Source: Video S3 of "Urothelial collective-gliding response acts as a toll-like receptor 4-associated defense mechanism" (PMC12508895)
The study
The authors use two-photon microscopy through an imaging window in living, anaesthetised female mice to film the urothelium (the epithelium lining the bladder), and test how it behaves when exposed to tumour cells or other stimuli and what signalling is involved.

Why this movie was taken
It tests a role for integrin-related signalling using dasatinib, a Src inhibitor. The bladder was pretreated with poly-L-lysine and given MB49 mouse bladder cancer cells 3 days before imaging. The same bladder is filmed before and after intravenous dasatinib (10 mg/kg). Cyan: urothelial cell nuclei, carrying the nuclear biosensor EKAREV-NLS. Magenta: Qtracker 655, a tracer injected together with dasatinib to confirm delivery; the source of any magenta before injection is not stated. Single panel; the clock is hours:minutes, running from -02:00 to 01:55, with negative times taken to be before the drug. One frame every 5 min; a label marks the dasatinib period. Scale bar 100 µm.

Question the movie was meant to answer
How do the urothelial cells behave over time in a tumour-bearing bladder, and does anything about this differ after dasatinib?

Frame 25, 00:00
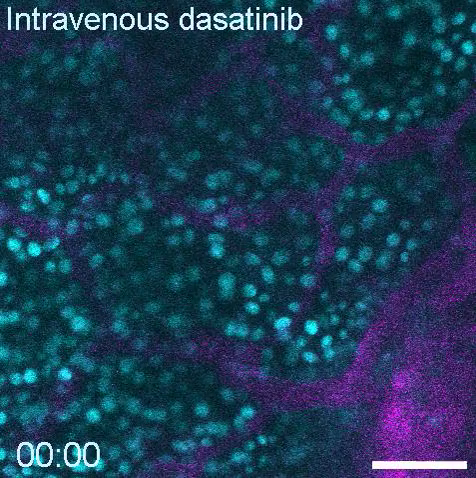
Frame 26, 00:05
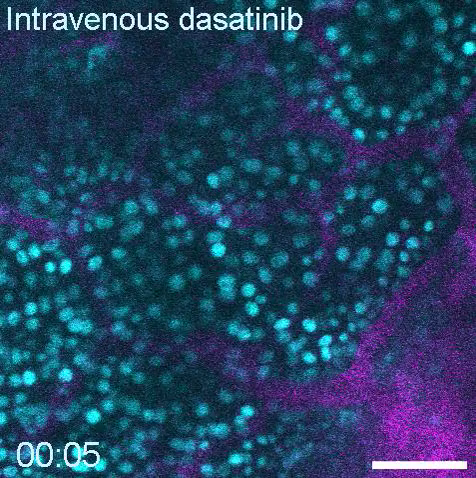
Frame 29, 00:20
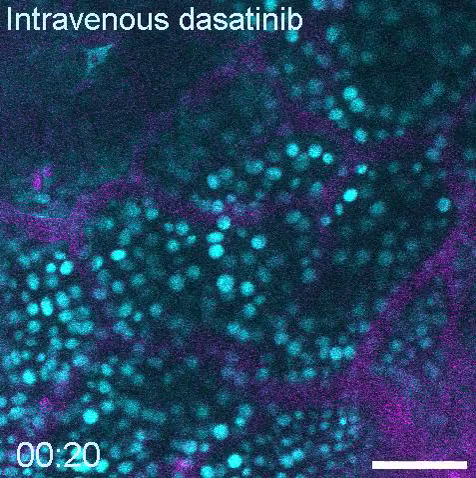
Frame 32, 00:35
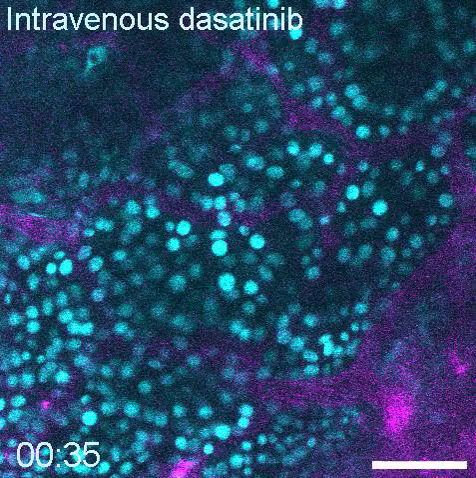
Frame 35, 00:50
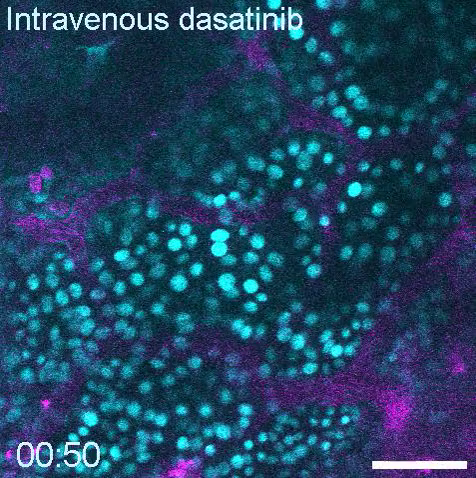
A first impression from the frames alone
The moving sheet freezes for almost two hours without scattering or opening gaps. Seen: after the drug, most matched nuclei shift only 1–4 µm over 15–30 minutes, against tens of µm expected at the pre-drug pace. Neighbours keep their arrangement. Known: Src-family kinases promote adhesion turnover, and dasatinib also inhibits Abl and other kinases. Inference: crawling may need continuous kinase activity while cell–cell and matrix attachments persist, so the sheet locks in place. With one bladder and no vehicle control, the cause is not settled.

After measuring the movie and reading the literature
Src-blocking drug halts a moving bladder lining
In one tumour-bearing mouse bladder, lining cells that were gliding together stop as soon as an intravenous Src-blocking drug appears and stay put for almost two hours; the authors already report this, and the movie cannot show whether the cells' attachments are altered.

What cannot be tested comes first. Only nuclei are labelled, so gaps between cells are invisible, and my substitute measure missed implanted holes. Nothing in the movie reports Src activity, adhesions or junctions. It is one bladder.

The arrest itself is real. Before the drug the lining glides as a sheet towards the lower left, with median movement of 3.2–16.4 µm in every one of 23 five-minute steps; after the transition frame it is 0–1.5 µm in every one of 23. Over 15 minutes, 250 of 271 matched pre-drug patches moved more than 10 µm, against 2 of 1898 after the drug, both probable mismatches. Post-drug frames degraded to pre-drug quality still read as still, and a stromal cell drifts opposite to the earlier flow. No creep remains in the old direction. The small late displacement, about 5 µm in 110 minutes, is similar in size to vessel drift. Pre-drug speed did fluctuate, with three dips, and focus changes at frames 22 and 36–42 limit matching.

Do cells keep their places? For 30 minutes, yes: 74% of nuclei match one-to-one, and scatter of 4 px would lower that to 39%. For the full two hours it is not shown, because only 147 of 402 nuclei remain matchable. The sheet was also orderly while moving, so cohesion is not something the drug adds.

The same measure gives 1.0 µm per step in the paper's stationary control movie and 2.5–2.8 in two migrating ones, one of which slows late without stopping. The drug therefore returns the sheet to rest.

This is the published result. The text reports a >70% fall, Figure 2A shows this field, and Figure 2B shows three of three mice. Their residual 8–13 µm/h overlaps their stationary bladders at about 9 µm/h, so the stop is close to complete. FAK inhibition does the same in two sets of three mice, MEK inhibition only halves speed, and oral vehicle leaves migration intact. I found no intravenous vehicle control.

The reader's mechanism, attachments persisting so the sheet locks, goes beyond the data: loss of propulsion would look identical. Published work points both ways, with dasatinib stabilising E-cadherin in pancreatic tumours and another Src inhibitor loosening junctions while blocking collective migration. Src inhibitors also disrupt a migrating group in zebrafish. What remains beyond the paper is a modest description of fast onset and short-term order.

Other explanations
1. Injection, Qtracker or handling (about 7%): for, the stop is present at the first tracer frame and no intravenous vehicle control was found in the passages and figures read. Against: MEK-inhibitor mice keep about half their speed, oral vehicle mice move normally. Qtracker in every one of those mice was not verified.
2. Spontaneous end or phototoxicity (about 3%): for, pre-drug speed fluctuates and mmc2 slows late. Against: abrupt stop at injection, 3 of 3 paired mice.
3. Pre-drug motion is stage drift, or the stop is refocusing (about 2%): for, focus/display change at frames 22 and 25. Against: stromal cell moves the other way; motion continues in steps 22→23 and 23→24 after the refocus (6.7, 7.4 µm).
4. Other dasatinib targets, or an effect through vessels (the remaining 3%, and also possible within the main explanation): not excluded by this movie; the FAK-inhibitor result favours the integrin pathway.
5. Active locking by strengthened junctions or adhesions (perhaps 20%, a subset of the main explanation): dasatinib reduces E-cadherin mobility in pancreatic tumours after 3 days; a Src inhibitor loosens junctions in head-and-neck cancer cells.

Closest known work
Nearest: PMC12508895 (source; passages opened), same movie, same arrest, plotted. Left over: neighbours held to a few µm for 30 min and a stop within one frame interval, both descriptive.
PMC4457032 (passages opened): three Src inhibitors disrupt collective migration of the zebrafish lateral line primordium; partial rescue by src mRNA for two of three. Different tissue and drugs.
PMC4480700 (passages opened): SU6656 blocks cohesive migration of head-and-neck cancer cells but disrupts E-cadherin junctions at 12 h; no scattering seen here within 30 min.
PMC4709331 (passages opened): dasatinib 10 mg/kg, 3 days, lowers E-cadherin mobility and strengthens junctions in pancreatic tumours; no moving sheet.
PMC2270904 (abstract only): FAK/Src-family-dependent focal adhesion turnover.

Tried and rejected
Delaunay neighbour retention (0.90–0.96 everywhere): rejected, it stayed at 0.91–0.94 under simulated scatter. Nuclei-free-area gap test: rejected, missed implanted holes and followed focus. Low signal as cause of pre-drug motion: rejected by degradation. Stage drift: rejected mainly on one stromal cell. Residual creep along the old direction: looked for, not found. Late vessel registration: unreliable, correlation below 0.5 after frame 41. Onset finer than 5 min: not resolvable.

